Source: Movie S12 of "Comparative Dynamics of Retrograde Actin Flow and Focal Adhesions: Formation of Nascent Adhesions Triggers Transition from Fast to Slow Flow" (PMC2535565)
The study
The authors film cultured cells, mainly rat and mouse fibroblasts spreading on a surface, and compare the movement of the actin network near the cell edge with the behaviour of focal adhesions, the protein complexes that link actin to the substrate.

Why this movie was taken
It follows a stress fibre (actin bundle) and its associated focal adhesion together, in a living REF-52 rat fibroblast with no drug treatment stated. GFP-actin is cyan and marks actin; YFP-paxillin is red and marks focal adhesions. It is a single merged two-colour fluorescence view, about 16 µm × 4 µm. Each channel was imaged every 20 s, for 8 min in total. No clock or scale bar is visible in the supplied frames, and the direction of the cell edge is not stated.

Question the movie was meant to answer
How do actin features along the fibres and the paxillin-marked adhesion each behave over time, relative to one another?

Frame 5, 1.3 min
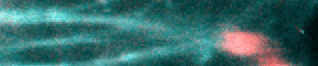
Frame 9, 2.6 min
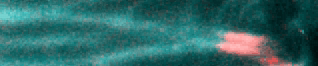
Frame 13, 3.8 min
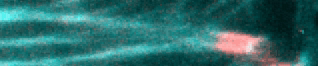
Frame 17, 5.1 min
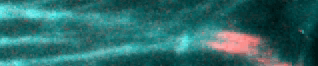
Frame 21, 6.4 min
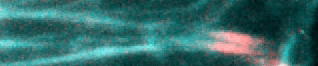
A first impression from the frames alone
The dense plaque withdraws and leaves a dim paxillin tail behind. Seen: the sharp outer boundary of dense paxillin retreats roughly 0.8 µm from 0.6 to 8.0 min, including a visible step at about 6.1-6.4 min near the end of the fastest actin flow. A dim, streaky paxillin zone still reaches about as far outward for most of the movie, so the outer boundary changes from a step to a ramp. Rigid sliding would carry a sharp edge along. Established: adhesion scaffolds contain both exchanging and long-lived paxillin. Inference: the outer end may be thinning in place while a residual population, perhaps integrin-bound and no longer loaded by actin, stays on the substrate. The plaque's creep would then be partly selective disassembly, not dragging. Bleaching and the display ceiling could produce part of this.

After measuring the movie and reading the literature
Adhesion creeps inward; no clear tail left behind
In the one filmed cell attachment patch, both ends of the dense part creep inward by about 0.6 micrometres in eight minutes, while the dim fringe outside it was there from the start and also draws in and fades, so the movie does not show a tail being left behind.

What this movie cannot decide comes first. The paxillin signal is clipped early on, nothing fixed in the field excludes stage drift, and no bleached mark separates physical sliding from turnover. Everything concerns one plaque in one cell.

A focal adhesion tied to a pulled actin bundle may creep inward as a whole, or lose material at its outer end and only appear to move. The first reader favoured the second, because the sharp outer edge withdraws while a dim tail stays.

The withdrawal is real: the outer edge of dense paxillin moves inward at 0.090 µm/min, about 0.56 µm. But the inner end advances at 0.081 µm/min, and the dense body keeps its length (slope -0.006, CI -0.019 to 0.006). The two-lobed pattern matches best when shifted by 0.60 µm, and a moving shape with free brightness fits best at 0.085 µm/min in all three profiles.

The tail does not clearly stay. Its outer limit retreats 0.7-0.9 µm on the full profile, and the outer ramp does not widen (slope -0.019, CI -0.053 to 0.008). The same measure on a simulated stationary tail gives 0.07-0.10 µm/min, so it would have been seen. A fixed plaque that merely fades is excluded as well. The dim shelf was there in frames 3-5.

Several measurements go against a simple rigid slide. The upper strand's tail lengthens late at 0.047 µm/min (CI 0.007 to 0.078), though from a starting frame I chose afterwards and not significantly over all frames. The inner end blurs, and the half-height length grows in frames 6-26. Fixed-shape fits misfit the fringe in opposite directions in the two strands. The upper tail window falls to 0.35 of its signal against 0.62 for a neighbouring adhesion, so bleaching alone does not explain it; the edge moving through that window could. The neighbour's inner edge drifts at a similar speed.

In movie S11, 0 of 8 adhesions shows significant ramp widening, but the intervals are too wide to exclude a small one; only 3 of 8 move inward at both ends.

The paper plots this motion in Fig. 3B at 0.12 µm/min. A paxillin-rich outer tip is known in U2OS cells (PMC7841166), while stably bound paxillin lies mostly at the actin-entry half (PMC6639384), opposite to a long-lived outer residue. The finding reduces to the paper's slow adhesion movement, with a weak one-strand lag as the only remnant.

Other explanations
1. Selective loss at the outer end with a stationary residue (the reader's): ~12%. For: upper-strand lag; tail windows fade more than the neighbour, though this equally fits the fringe moving away. Against: constant dense length, full-profile and lower-strand tail limit retreat, simulated stationary tail. Thinning at the outer end cannot be seen while the plaque is clipped.
2. Balanced turnover (gain inside, loss outside) as the molecular mechanism of the shift: not separable from physical sliding by edge tracking; overlaps the best explanation, so no separate share. For: spreading inner end, non-rigid fit. Against: the shifted lobe pattern, weak because that pattern is mostly the inner notch and early frames are clipped.
3. Fixed plaque that only bleaches and clips: rejected; simulated outer edge moves -0.003 to -0.008 µm/min, and it cannot advance the inner end.
4. Stage or whole-cell drift as the source of the motion: ~15%. The neighbouring plaque's inner edge moves -0.080 [-0.101, -0.050] at nearly the same speed, its outer edge -0.027 [-0.075, 0]; it is cropped and there is no fiducial. Drift would also make the tail reading void.
5. Codec and bleed-through: contributes to single frames. Red has 2-px steps (2.9 vs 10.8); the fringe is blocky in frames 8, 10, 25, 26; red covaries with cyan (slope 0.45-0.66).

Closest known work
Nearest: PMC2535565 (source, opened): same adhesion, inward movement plotted. Left over: equal motion of both ends, and the fringe, neither described in the text read.
PMC7841166 (opened, passages): paxillin extends beyond vinculin, zyxin and VASP at membrane-facing ends, longer near moving edges. Same: paxillin-rich outer tip. Differs: two-protein structured illumination in U2OS; no sliding plaque leaving it behind in the passages read.
PMC6639384 (opened, passages): ~40% of paxillin stably bound, located in the proximal (actin-entry) half in 69% of adhesions; runs against a preferentially long-lived outer residue.
PMC8007706 (opened, passages): beta3-integrin mutant adhesions slide inward rapidly with faster paxillin dissociation; mutant.
PMC11217342 (opened, passages): centripetal sliding with disassembly after KANK1 activation; induced.
PMC3136503 (opened, passages): tracks paxillin adhesions, names sliding as future work.

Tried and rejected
Stationary-tail test on three profiles at fractional and absolute thresholds: weak upper-strand lag only. Fixed plaque plus bleaching and clipping: rejected by simulation. A discrete step at frames 20-21: not clearly above other jumps. My earlier statement that bleaching suffices for the fringe: withdrawn, since the upper tail fades more than the neighbour. Fringe-only speed fit: inconclusive. Ramp widening in S11: 0 of 8, with wide intervals. Searches for integrin remnants or outer-end loss: no direct match in titles and openings.

